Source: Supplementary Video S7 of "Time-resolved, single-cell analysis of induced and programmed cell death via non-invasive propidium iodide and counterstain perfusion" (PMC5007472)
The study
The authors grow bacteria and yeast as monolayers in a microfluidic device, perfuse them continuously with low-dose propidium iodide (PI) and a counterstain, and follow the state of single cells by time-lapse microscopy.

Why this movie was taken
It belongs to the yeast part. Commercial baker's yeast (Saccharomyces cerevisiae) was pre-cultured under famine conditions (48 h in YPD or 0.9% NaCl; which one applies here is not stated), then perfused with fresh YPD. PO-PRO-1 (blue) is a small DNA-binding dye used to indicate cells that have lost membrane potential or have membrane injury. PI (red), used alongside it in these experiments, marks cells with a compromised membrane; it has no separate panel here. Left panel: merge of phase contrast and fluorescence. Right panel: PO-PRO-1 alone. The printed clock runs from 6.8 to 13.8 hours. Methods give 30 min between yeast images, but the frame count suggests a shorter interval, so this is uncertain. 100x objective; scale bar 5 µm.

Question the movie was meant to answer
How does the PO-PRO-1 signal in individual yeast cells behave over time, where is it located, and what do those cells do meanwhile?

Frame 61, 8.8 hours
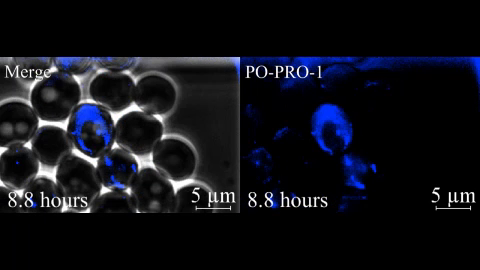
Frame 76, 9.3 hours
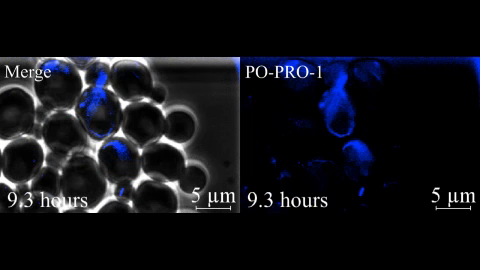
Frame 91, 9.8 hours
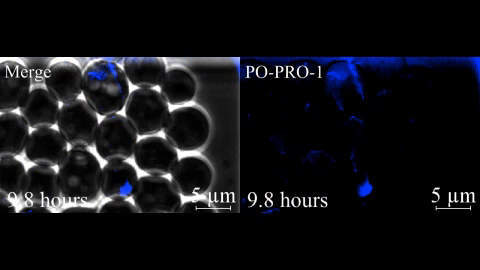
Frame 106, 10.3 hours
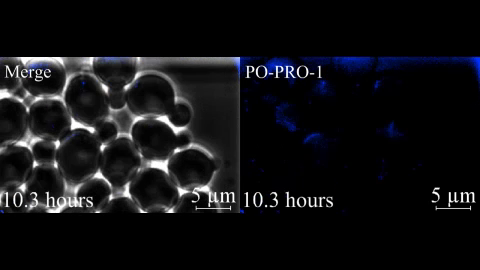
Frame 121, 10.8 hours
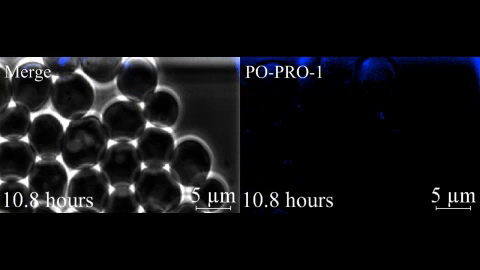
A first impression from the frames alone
Dye ends up concentrated in the presumed daughter while the mother is nearly empty. Seen: at 9.3 h the larger cell has a dye cap and the small cell at its opposite end holds a short streak. At 9.8 h the larger cell is nearly dye-free, and the small, grown cell holds a bright mass about 2 µm wide, with a faint thread leading toward it. Established: yeast mothers usually retain many damaged components. Inference: if the pair is mother and daughter, the dye-bearing material is passed preferentially to the daughter, opposite to that expectation. Directed delivery of membranes (mitochondria, ER or vacuole-derived) would fit better than an equal nuclear split. Separate export and uptake remains possible.

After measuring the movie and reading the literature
Dye mostly in the daughter, one yeast pair
In one of the three dye-stained yeast pairs measured, nearly all the dye still visible after half an hour sat in a compact mass in the grown daughter, but half of the pair's dye had gone and no passage between the cells was caught, so delivery is not proved.

What cannot be tested comes first. No frame shows dye crossing the neck, no marker names the stained structure, and the intensities are clipped for display. The file holds 15 images for 15 frames each, so the finding rests on two exposures 30 minutes apart.

The pattern itself is real in one pair. At 9.3 h the larger cell has a dye cap and its small bud a streak, with 8% of the pair's displayed dye in the bud. At 9.8 h the grown daughter holds 82%, almost all in one mass of 2.7 by 1.9 um; the merge panel agrees, and nearby unstained cells are near zero. The bud keeps its place among the same neighbours, and Figure 5e shows it joined to the capped cell, so kinship is likely.

It is not a rule. Of three stained pairs measured, one shows it. The upper pair's mother keeps most of its dye (131k of 160k units), and in the top pair at 7.3 h the larger cell holds more (134k against 54k). Movies S3 and S6 show only dying stained cells.

Was the dye delivered? A faint line across the contact, and a streak in the bud before the mother emptied, favour passage of an organelle. Mitochondria and vacuoles enter small buds, nuclei only large ones, and mitochondria can stack briefly. Three measurements go the other way. The pair loses 48% of its total; the daughter gains only 41% of what the mother loses; and the same movie shows a cell filling from 310 to 449k units, and later losing more than half, in single intervals. So the daughter could have taken up dye itself while the mother cleared hers. That uptake filled the whole cell, unlike the daughter's compact mass, which keeps delivery slightly ahead (about 0.42 against 0.33). A nucleus with an unseen partner is also possible (0.16).

The source paper already pictures this pair in Figure 5e and calls it DNA passage into the daughter; its video legend says the dye was distributed between both cells. It does not remark on the uneven split, nor do Figures 6, S6, S9 or S10. The claimed contrast with mothers retaining damage is weak, because the dye reports nucleic acid and permeability rather than damage, and healthy organelles normally travel to buds. What is left is one number from one pair. Unclipped z-stacks every 1-2 minutes with nuclear and mitochondrial markers would decide.

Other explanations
(1) Separate uptake by the daughter plus clearance from the mother, about 0.33. For: dye is perfused continuously, a cell goes 310 -> 449k and another step 452k -> 211k in single intervals, and the totals do not balance. Against: that uptake was whole-cell, whereas the daughter has one compact mass; line across the contact; earlier streak in the bud.
(2) Nuclear passage or anaphase, partner nucleus out of focus or under the cut-off, about 0.16. For: size of the mass, bridge-like line, large bud, DNA dye; the authors' own reading. Against: no partner mass in the mother (max 166, at its rim), irregular outline, streak already in a small bud.
(3) Wrong pairing of cells, about 0.06. For: 30 min gaps, growth from about 2.5 to 5.4 um in one interval is fast. Against: same neighbours, Fig. 5e.
(4) Noise, encoding or other artefact, about 0.03. Against: stable in each hold (86.2-86.7k; 39.3-39.6k), in both panels and in Fig. 5e. Black-level cut-off and focus may exaggerate the mother's emptiness.

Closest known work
Nearest: PMC5007472 (source, opened). Same pair, same passage reading. Left as new: only the number, 82% of remaining displayed dye in the daughter in one pair, and that totals do not balance.
PMC8627559 (opened): order of organelle entry into buds; same route, but healthy marked strains and no dye.
PMC9010424 (opened): mitochondria stacked at bud tip in dma1 dma2 mutants, briefly in wild type; wild-type mothers keep mitochondria.
PMC6143240 (opened): a cationic DNA dye prefers mtDNA in mammalian cells; different dye and cells.
PMC10538663 and PMC4232608 (search abstracts only): damaged mitochondria and DNA circles kept by the mother, the opposite direction, but these follow marked damage or circles.

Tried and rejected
Spliced or duplicated time points: none. Outline error: 2,000 jittered outlines keep the reversal. Mass balance: went against simple transfer. One-interval uptake and clearance: both found elsewhere in the movie, so that rival was raised. Other pairs: do not repeat it; the upper bud lies in the blue edge glare at 9.8 h, so its own split there is unusable. Follow-up at 10.3 h: mother not identified securely, no claim beyond 9.8 h. Searches for dye recovery with budding and for reversed inheritance found no match.

